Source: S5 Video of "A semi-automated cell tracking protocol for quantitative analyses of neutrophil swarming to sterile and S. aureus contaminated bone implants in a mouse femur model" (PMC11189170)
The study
The authors film the bone marrow of living, anaesthetised mice through a lens system implanted in the right femur, beside an L-shaped titanium pin that is either sterile or contaminated with Staphylococcus aureus (MRSA strain USA300). They develop a semi-automated way to segment and track moving cells.

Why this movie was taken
To follow host cells and bacteria together near a contaminated pin, 2 hours after implantation according to the caption. Catchup mice have tdTomato-expressing neutrophils (apparently the red channel); the bacteria express ECFP or EGFP (apparently green; which reporter is not stated for this movie). Autofluorescent objects can also appear. Two-photon stacks 60 µm deep are shown as a 2D projection, one panel, probably the whole field of about 424 × 424 µm. Frames are 30 s apart for about 30 min; no clock is printed. The white and cyan boxes mark two different bacteria being followed; they are absent from the first frame. Scale bar 100 µm.

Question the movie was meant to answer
How do individual bacteria and neutrophils move over time, and how, if at all, are their positions and movements related?

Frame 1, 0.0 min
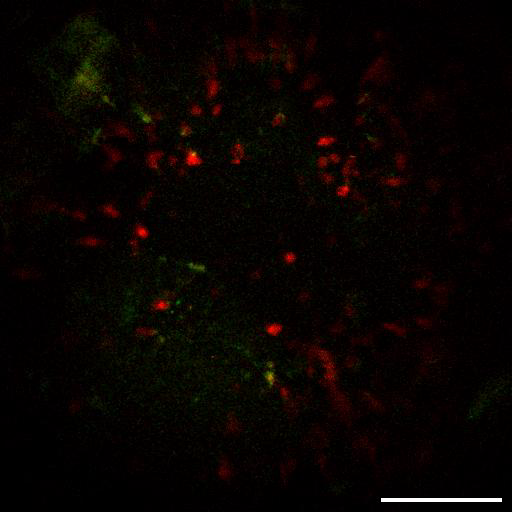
The marrow here is both the organ that makes neutrophils and, around a contaminated pin, the site of infection. Neutrophils crawl by actin-driven amoeboid movement, and in other tissues they home on bacterial products and damage signals, then engulf what they reach. *S. aureus* has no flagella and cannot swim, so any bacterium that changes place must be carried by fluid, by tissue motion or by a host cell. The movie tests which, and whether neutrophils steer toward bacteria.

About two hours after implantation, tdTomato neutrophils already populate the marrow as separate bodies roughly 10–15 µm across, some rounded and some elongated as crawling cells can be. They lie mostly in a loose ring around a sparsely occupied centre, which could reflect injured tissue, marrow architecture or uneven imaging depth. A few bacterial-reporter puncta, small enough to be cocci or little clusters, sit within about 20 µm of one bright neutrophil in the lower left part of the marrow. Larger objects bright in both channels, and the diffuse patches, are probably autofluorescent. One neutrophil in the upper left overlaps a spot of mixed signal, possibly cargo, but a 60 µm projection can stack separate objects. A single frame cannot show whether any of these cells are moving.

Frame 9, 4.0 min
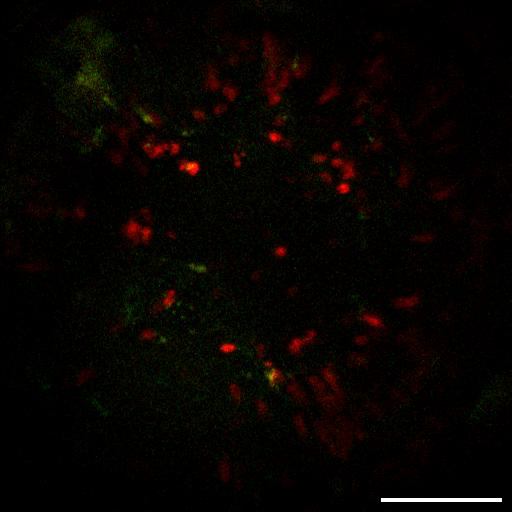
Neutrophils are patrolling the marrow by crawling, at very different speeds. Two of them, one on the upper edge of the sparse centre and one on the lower, each covered about 40 µm in 4 minutes, a steady 10 µm/min. The lone cell between them moved only about 10 µm. Fixed autofluorescent bodies held their places, so this is active migration, not tissue drift. On the left, a neutrophil closed a gap of some 25 µm and now touches or overlaps a neighbour; one approach cannot distinguish recruitment from a chance meeting.

The mixed-signal spot moved about 10 µm with its neutrophil, making accidental overlap less likely. A carried bacterium fits, as would an autofluorescent granule.

The lower-left bacterial puncta stayed nearly still while the adjacent neutrophil lengthened and shifted along them without clearly engulfing any. The lower fast crawler's path did shorten its distance to them, from about 80 to 55 µm, although it headed somewhat below them; the upper one was far away. A single approach along the rim does not show pursuit.

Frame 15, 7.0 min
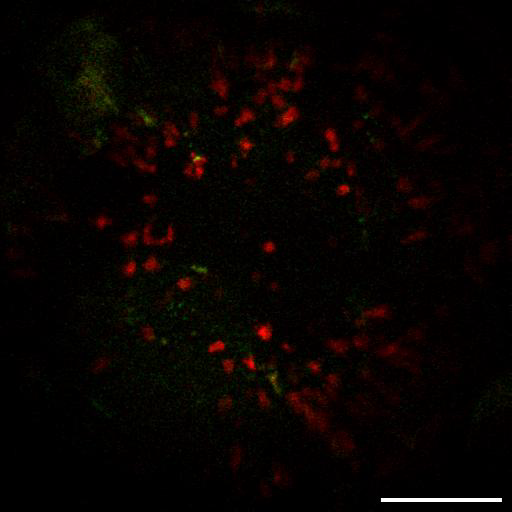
The neutrophils keep crawling and regrouping rather than settling into stable clusters. The left-hand group, compact at 4 minutes, loosened into separate bodies, so contact there was short-lived. Its U-shape is probably touching cells, since two lay near the positions of its arms half a minute earlier. The upper fast crawler continued at about 8 µm/min, but the lower one nearly stopped, shifting less than 10 µm in three minutes.

The mixed-signal spot shifted about 8 µm, while the neutrophil material around it stretched and parted. One body kept the spot as another separated below, and two or three now crowd around it. This complicates simple carriage by one cell: the spot may be a bacterium at a shared contact, cargo inside one cell, or autofluorescence. The upper crawler moved closer to it, to about 40 µm, but one approach does not show chemotaxis.

The neutrophil beside the lower-left puncta crawled some 17 µm, so that it now lies about 20 µm from their centre, leaving them largely in place. Its closeness produced no visible uptake, fitting non-motile bacteria held in tissue.

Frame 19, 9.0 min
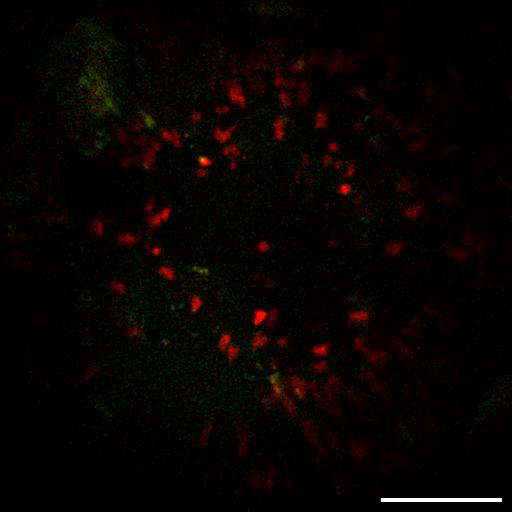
The mixed signal is becoming more closely linked to a single neutrophil. The crowd around it resolved into one compact, bright cell with the spot inside or on it, while a dimmer neighbour stays below. Cell and spot together shifted only about 4 µm, which favours cargo over a shared contact, though autofluorescence remains possible. The upper crawler continued to approach, now about 25 µm away, but slowed to roughly 6 µm/min.

The neutrophil that had edged away from the lower-left puncta turned back: it crawled about 19 µm round their side and now lies some 12–14 µm from them. A second neutrophil, from the left rim, crawled in a similar direction. The first cell has thus stayed within about 22 µm of the puncta for the whole 9 minutes, which looks more like local searching than a chance pass, although tissue guidance could also hold it there. The puncta barely moved and there is still no visible pickup. To the right of the centre, an isolated punctum flickered in brightness but held its place, while a rounded neutrophil about 30 µm away also stayed put.

The U-shape straightened and separated into distinct bodies, supporting touching cells.

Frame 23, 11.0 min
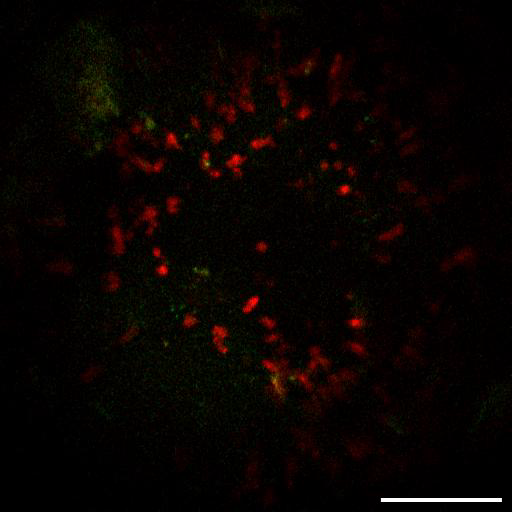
The mixed-signal spot now looks more like a nearly fixed object that neutrophils handle than cargo moving with one cell. It shifted only 2–3 µm while the bright cell body lay first to its right, then curved beneath it, then to its left and around it, ending split into pieces above and below. This weakens my 9-minute reading, although a cell turning around an internal particle could look similar, and autofluorescence is still possible.

The upper crawler stalled, then moved about 10 µm without getting closer than roughly 25 µm to the spot, so its earlier approach did not become pursuit. Another neutrophil, to the upper right of it, crawled nearly 20 µm toward that area.

The neutrophil lingering at the lower-left puncta curved on beneath them, moving about 16 µm yet still ending some 12–13 µm away, with no visible uptake. It keeps circling at arm's length instead of leaving. A second neutrophil nearby rounded and paused. On the left, a touching pair parted to about 20 µm, another brief contact.

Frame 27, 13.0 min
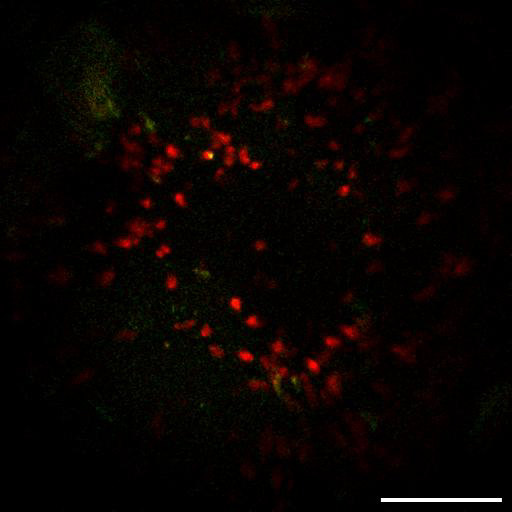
The mixed-signal spot is again moving with a neutrophil. After a minute and a half of small shifts among stretched cell bodies, it jumped about 6–8 µm in the last half minute and ended sharp and bright at the edge of one compact cell, while fixed autofluorescent bodies barely moved. My 11-minute reading of a nearly fixed object is therefore weaker: attached or internalised cargo fits better, although an autofluorescent granule would look the same.

A second moving signal has become traceable in the outer marrow beyond the lower rim. It is faint and elongated, about 15 µm long and so too large for one coccus, and it travelled some 20 µm toward the rim in two minutes. That is crawling speed, so a cell probably moves it, but only weak tdTomato lies near it.

Along the lower rim of the sparse centre, several neutrophils each crawled about 12–15 µm in a shared leftward direction, while one on the left rim moved 13 µm downward, to about 24 µm from the lower-left puncta. A common attractant is possible, as is tissue guidance. The neutrophil lingering there merely stretched out about 12 µm from the largely stationary puncta, with no visible uptake.

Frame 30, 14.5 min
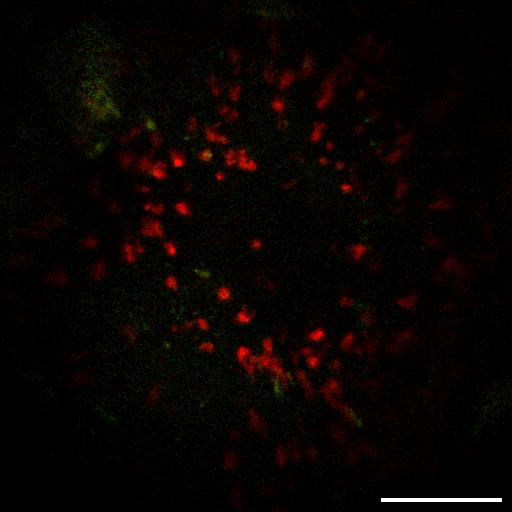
Neutrophils beside the mixed-signal spot have paused rather than carrying it further. The spot wandered only about 3–4 µm, with its neutrophil first mostly to one side and finally appearing as a dim halo around it. That pairing still favours attached or internalised cargo, but sustained transport is unproven and autofluorescence remains possible. Both signals dimmed at the end, which may be a change of depth. The upper crawlers bunched together without closing on it.

The elongated signal beyond the lower rim gained a likely carrier: a long tdTomato cell now touches its leading end, and the signal followed some 12 µm toward the rim, like cargo at a crawling cell's rear.

Along the lower rim, the shared leftward movement is breaking up. Two cells kept crawling, about 13–14 µm each, while a neighbour turned downward and another barely moved. Several others gathered into a touching chain; a small mixed spot lay still some 20–25 µm from it for a minute, then faded, and the chain did not extend to it. The left-rim neutrophil stopped, and the lower-left puncta stayed put with no visible uptake. These differing responses weaken the case for one strong attractant at the puncta.

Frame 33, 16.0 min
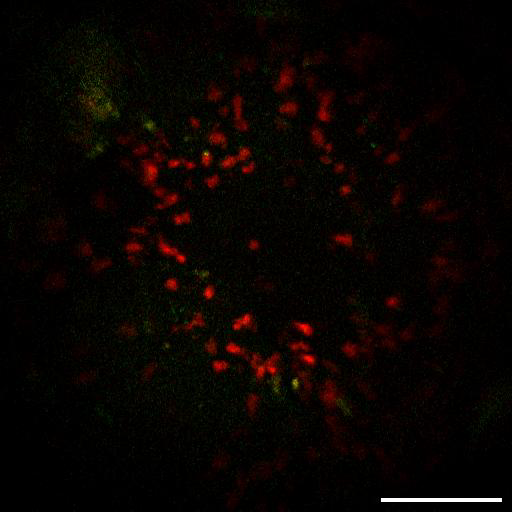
The neutrophil with the mixed-signal spot is reshaping around it, not transporting it. The spot held within about 2 µm while the cell body extended below it, rounded up over it, then extended again. That persistent contact fits a neutrophil handling a bacterium, held outside or engulfed, though an autofluorescent granule could look the same. Both signals peaked together when the cell was round, probably from compaction or depth.

The elongated signal beyond the lower rim is still travelling, another 13 µm or so, in line behind the same long tdTomato cell. That steady pairing strengthens the case for a neutrophil hauling bacterial material at its rear.

Beside the lower-rim chain, a faint mixed spot stayed put for a minute, then a much brighter one lit up some 11 µm away, where a similar spot had lain at 13–14 minutes. A stationary object returning to the imaged depth, with a second one nearby, explains this better than one fast-moving bacterium.

The chain loosened as cells at its left end separated, another transient contact. A neighbour crawled 13 µm leftward, while the lower-left puncta stayed put, with no visible uptake.

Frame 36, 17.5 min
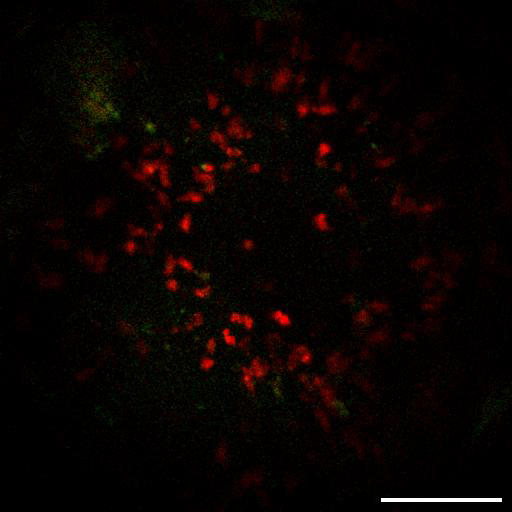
The neutrophil handling the mixed-signal spot has begun to crawl again, and the spot goes with it. After half a minute of near rest, the spot covered about 10 µm in the next minute, toward the lower marrow. A compact cell body stayed beside it, ending with the spot on its edge, while fixed autofluorescent bodies shifted only about 1 µm. That is ordinary crawling speed: the cell has gone from reshaping in place to migrating. Attached or engulfed cargo now fits best, though a granule in the cell would travel the same way.

The bright spot below the chain was gone half a minute later. It had appeared repeatedly at about that place, so it probably left the imaged depth again rather than being carried off. The elongated signal beyond the lower rim slowed to about 5 µm in the interval but stayed behind its tdTomato cell.

Elsewhere, neutrophils move faster without visible targets. One crossed into the sparse centre, covering about 24 µm at 16 µm/min, and a lower-rim cell went some 20 µm leftward. The lower-left puncta stayed put with no visible uptake.

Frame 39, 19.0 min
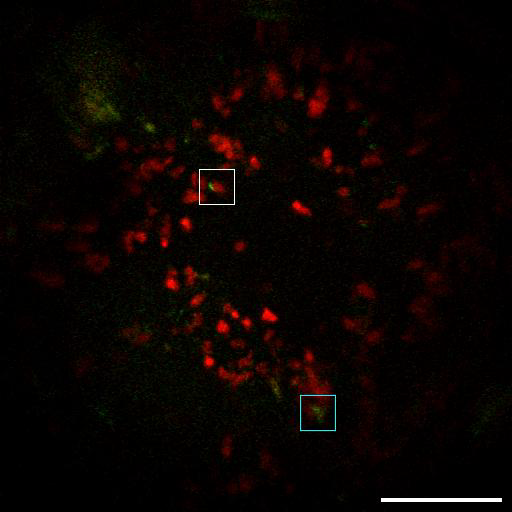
The neutrophil with the mixed-signal spot is still crawling, and the spot travels with it. It moved another 17 µm or so toward the lower marrow, roughly 5–6 µm per half minute, ending sharp at one edge of a dim cell body. The authors' tracking box now marks it as a bacterium, so an autofluorescent granule is less likely. Attached or engulfed *S. aureus* fits, but the projection cannot separate the two.

The second boxed bacterium is the elongated signal from the outer marrow, now below the right end of the lower-rim chain. It moved about 19 µm leftward, speeding up slightly. That is crawling speed, and a fixed autofluorescent body nearby stayed put. The long tdTomato cell it had been following merged into dim, shifting signal overlapping it, so a neutrophil probably still carries it, though the cell's outline is no longer clear. The signal is too large for one coccus, so the box may hold a small cluster. The two signals moved in different directions, which argues against whole-tissue drift.

The neutrophil in the sparse centre crossed another 22 µm, slowing at the end, without reaching either one. The lower-left puncta remained put.

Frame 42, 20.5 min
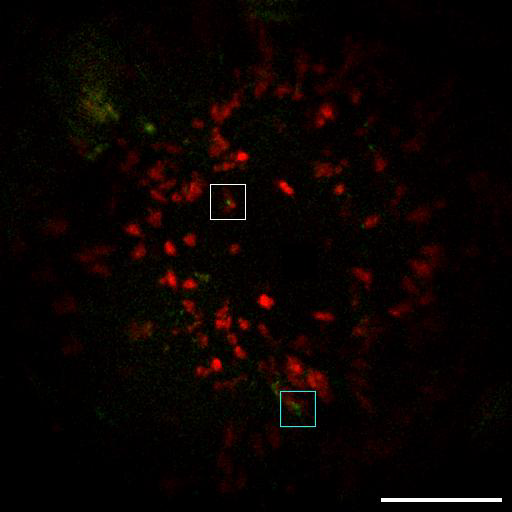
Both boxed bacteria are still moving at cell-crawling pace, and the case for host-cell transport is strongest for the upper one. It covered about 20 µm toward the sparse centre, in half-minute steps of roughly 4–8 µm, with its neutrophil alongside. The cell body mostly lay ahead on the travel side, so the bacterium rode toward the rear, and the pair then overlapped. In crawling neutrophils the rear is the contractile uropod (PMC3808352), but surface attachment and a phagosome look alike here. The cell's dimming is probably depth.

The lower bacterial signal went about 17–19 µm leftward at a steady 5–7 µm per half minute. It stayed over 10 µm long. Only faint tdTomato surrounds it, so its carrier is still inferred.

The neutrophil crossing the centre sped up again, covering about 20 µm. It came within some 50 µm of the upper bacterium because both moved, not by steering at it. Beside the largely stationary lower-left puncta, one neutrophil approached to about 9 µm and stalled, without visible uptake.

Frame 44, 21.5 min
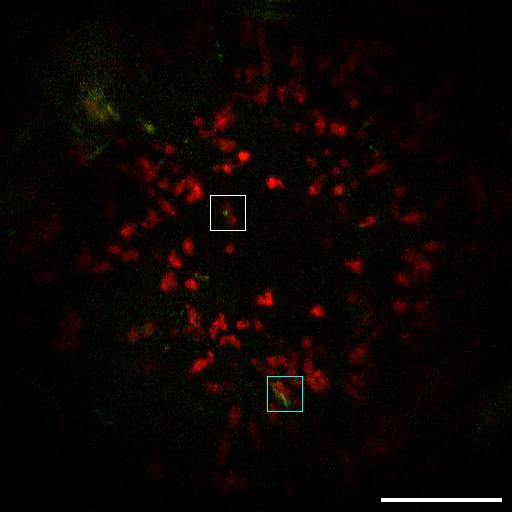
Both bacteria are still moving with the marrow's crawling cells, but the upper one is slowing. Its two half-minute steps were about 6–7 and then 3 µm, while a dim, elongated neutrophil stayed alongside. The bacterium now sits on the cell's flank rather than clearly at its rear, so my uropod reading was too specific; uptake and surface attachment both remain possible.

The lower bacterial signal kept its pace, about 6–7 µm per half minute, turning toward the lower-rim chain; its box jumped further than the signal did. A clearer tdTomato body now overlaps its upper side, which supports a neutrophil carrier. The signal has reached a fixed autofluorescent body that has lain below the chain from the start, and the two together make a streak almost 20 µm long, so its length and brightness here do not report the bacteria alone.

The neutrophil crossing the centre slowed to about 11 µm/min, with a thin tail behind, probably its uropod. It stayed nearly 50 µm from the upper bacterium. The lower-left puncta remained in place, with no visible uptake; the neutrophil beside them stretched along their edge.

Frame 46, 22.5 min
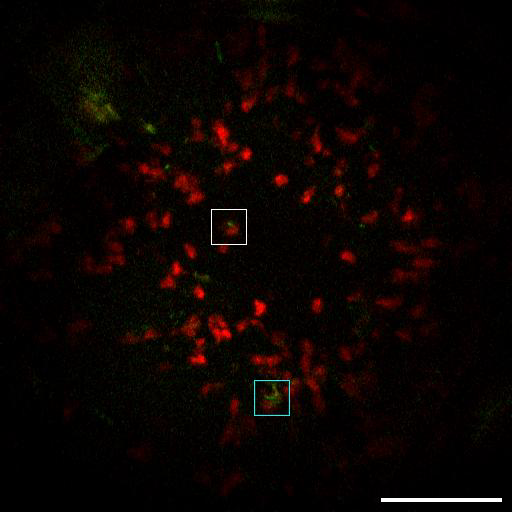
The upper bacterium is still riding with its neutrophil, in even steps of about 5 µm per half minute toward the lower marrow, so last interval's slowing was only a pause. The cell drew up into a compact body ahead of the bacterium, which again sits at its trailing edge. After a spell on the flank, this suggests cargo that shifts position on or in a reshaping cell. Attachment and uptake remain unresolved.

The lower signal is crossing the fixed autofluorescent body. Together they condensed to a bright spot, then spread into a branched patch, while the combined centre moved only about 7–8 µm. One coccus cannot change shape like that; a moving bacterial cluster overlapping a stationary body can. The carrier is hard to judge during the overlap.

The neutrophil that was crossing the centre paused, rounded up and moved about 6 µm back the way its thin process pointed, ending roughly 55 µm from the upper bacterium. That process may therefore have been a new leading protrusion, not a uropod as I suggested. Another neutrophil slipped past a small stationary mixed signal on the left rim without visible pickup. The lower-left puncta are still in place, with one neutrophil close against their edge and others gathering beside and below them.

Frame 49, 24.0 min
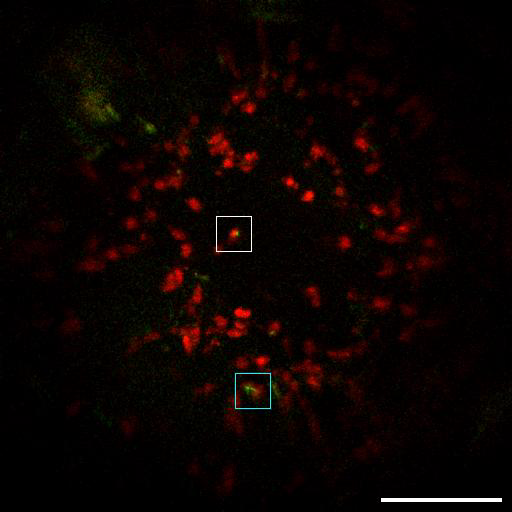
The upper bacterium is moving around or across its neutrophil as well as travelling with it. It covered about 9 µm in shortening steps, roughly twice the cell's own net shift, passing from the trailing edge over the spread cell body to the opposite flank as the cell became compact again. Cortical flow or deformation could carry an attached coccus or a phagosome this way, so uptake remains unresolved.

The lower signal has come clear of the fixed autofluorescent body. It moved about 16 µm leftward beside a tdTomato body, with steps of roughly 8, 7 and 2 µm, while the body stayed behind as a faint streak. So the branched patch was an overlap, and neutrophil carriage gains support.

A faint mixed spot on the lower rim shifted about 7 µm alongside another neutrophil, then nearly stopped: possibly a third passenger, or autofluorescence.

Neutrophils are now gathering around the lower-left puncta: their coverage of the tissue within 25 µm rose from about a fifth to over a quarter, mostly as a clump some 20 µm below. One cell lingering there is old behaviour; several arriving is new. The neutrophil from the centre ended about 60 µm from the upper bacterium, showing no pursuit of it.

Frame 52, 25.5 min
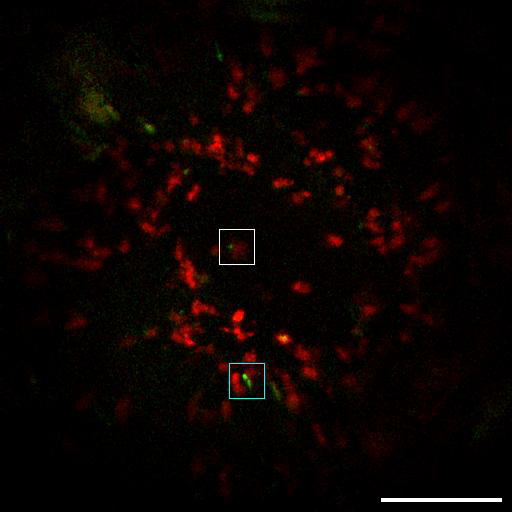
Neutrophils are closing in on the lower-left puncta from several sides. Cells from above, below and the lower rim moved in, and tdTomato coverage within about 12 µm of the puncta rose from a fifth to almost a half, while at least one punctum remained visible in place. Cells arriving from different directions suit a shared local attractant better than one tissue track, though no signal is imaged.

The upper bacterium stays with its neutrophil while changing sides again. It moved only about 3 and 4 µm as the cell spread and extended downward beneath it, then about 10 µm in the last half minute, ending on the flank opposite its start. Their net shifts match at 12–13 µm, so transport holds, though attachment and uptake still look alike. Both signals dimmed, probably with depth rather than cell lysis.

The lower bacterial signal slowed (6, 5, then 4 µm) and sharpened into a two-lobed streak about 10 µm long, probably several cocci or smear from movement during the scan. It left the tdTomato body it overlapped and now lies beside a bright neutrophil, so contact fits better than clear engulfment.

The possible third passenger gained support: it sped up over about 10 µm, and its neutrophil closed over it. Uptake is possible.

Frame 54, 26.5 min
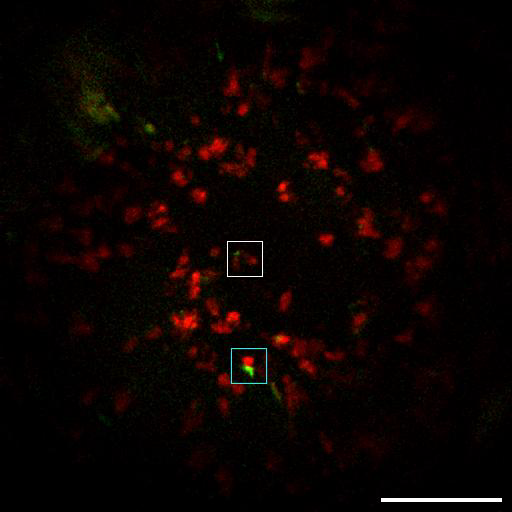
Neutrophils have now closed over the lower-left puncta. Cells that were converging half a minute earlier crawled up to about 18 µm and merged into a dense body on the site, covering roughly 70% of the tissue within 12 µm, while faint bacterial signal remained at its edge. Contact is clear, but the projection cannot show uptake.

The lower bacterial signal appears to be changing neutrophil partners. It stopped moving leftward, shifted about 6 µm then 2–3 µm toward the sparse centre, and left the cell beside it. It now touches a compact neutrophil that itself moved only about 3 µm, while the autofluorescent streak nearby stayed put. That cell may have pulled the cargo in with a protrusion, or a dim carrier may have brought it. The brighter, hooked signal remains too large for one coccus and lies against the cell, so uptake is not shown.

The upper bacterium moved in steady steps of about 4 µm. Its neutrophil spread into two dim lobes or parted from a neighbour, leaving the bacterium again at the trailing edge.

The neutrophil from the centre resumed crawling, about 17 µm. This took it from roughly 90 to 65 µm from the lower bacterium, but one approach does not establish pursuit.

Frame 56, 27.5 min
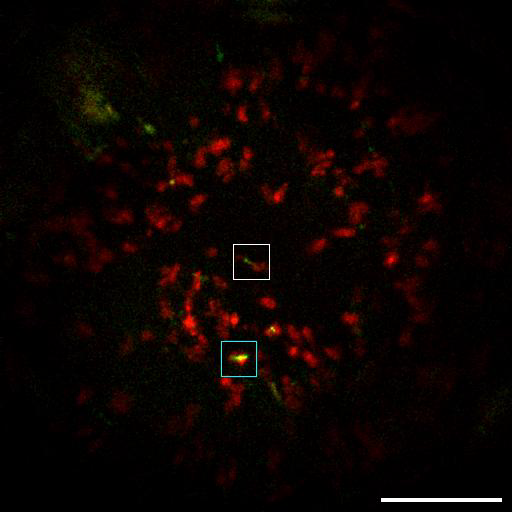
The lower bacterial signal has drawn onto the neutrophil it was touching. The cell led, shifting about 6 µm toward the lower-left marrow with the signal still at its edge. In the last half minute the signal moved 8–9 µm while the cell moved only about 2 µm, ending as a streak about 12 µm long across the cell body. That supports capture by this partner and probably uptake, but material draped over the cell would look identical in projection.

The upper bacterium moved about 3, then 7 µm. Its neutrophil formed an arch with the bacterium at the apex, then straightened with it along its length, supporting one spread cell over parting neighbours. The lower-rim passenger moved several micrometres with its compact neutrophil, strengthening carriage. A small mixed spot that had wandered among upper-left neutrophils for some five minutes, often dim, brightened against one of them: a fourth possible bacterium.

The group over the lower-left puncta held together and began to spread into a chain of cells rather than dispersing, unlike the brief contacts seen earlier. The neutrophil from the centre crawled about 15 µm toward the lower-left, coming nearer all three bacterial signals; its path singles out none as a target.

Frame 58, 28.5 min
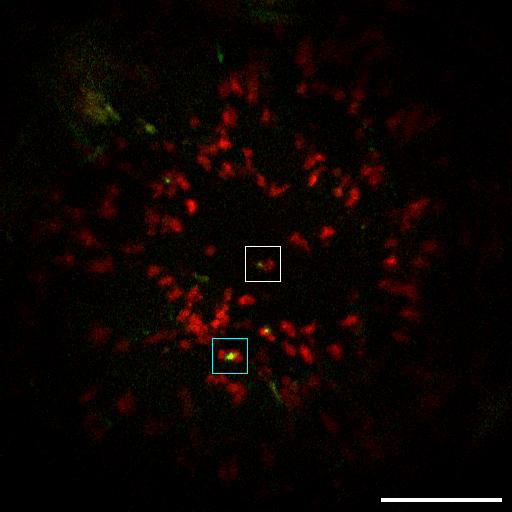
The upper neutrophil appears to be drawing in its rear and bringing the bacterium with it. The bacterium jumped about 9 µm, then 2–3 µm, while the stretched cell shortened into a dim, compact body that itself shifted only about 8 µm. The bacterium again trails, as cargo on or in a retracting uropod would, still without separating attachment from uptake.

The lower signal tightened from a streak to a bright clump and moved about 4 µm per half minute with its neutrophil, ending flanked by tdTomato on both sides. That strengthens the case for uptake, though two touching cells could also sandwich it. The lower-rim passenger slowed to about 3 µm per half minute, still with its cell. The upper-left candidate drifted only 4 µm and lies among several cells, so its carriage remains weak.

The group over the lower-left puncta is growing: its coverage of the tissue within 25 µm rose from about a third to nearly a half as neighbours packed in beside it.

Two neutrophils from the right crawled 14–18 µm into the centre, one now about 35 µm from the upper bacterium, which also moved toward them, so this does not establish pursuit. The neutrophil from the centre passed the lower-rim passenger and moved away from it.

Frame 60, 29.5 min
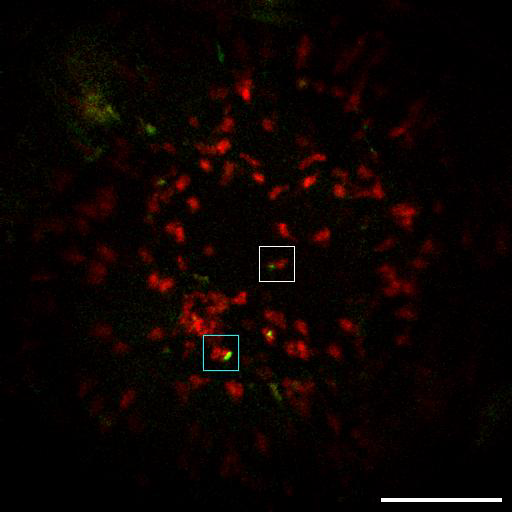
The upper neutrophil is still hauling its bacterium, now rightward: the cell advanced about 7 µm then 2–3 µm, while the bacterium followed in steps of about 5 and 6 µm and stayed at the trailing edge. That resembles a front extending and a rear catching up, with cargo in or on the uropod.

The lower signal moved only 2–3 µm, as its neutrophil collected on one side. It ended as a sharp, 8–10 µm streak at the cell's edge, which weakens my 28.5-minute case for uptake; attachment fits as well. Its box shifted further than the streak did. The lower-rim passenger nearly stopped while its neutrophil changed shape. The upper-left candidate dimmed as neighbouring neutrophils pulled away, further weakening carriage.

The neutrophils over the lower-left puncta now form a dense, partly ring-like group about 40 µm across. It overlaps the puncta's expected position, where faint mixed signal remains, but its densest part lies nearly 20 µm to one side, toward the lower bacterium. Early swarming around bacteria fits, though injured tissue there could draw cells as well. A centre crawler covered 15 µm but headed past the upper bacterium. So carriage explains the upper bacterium best, while local gathering, not individual chase, marks the puncta.

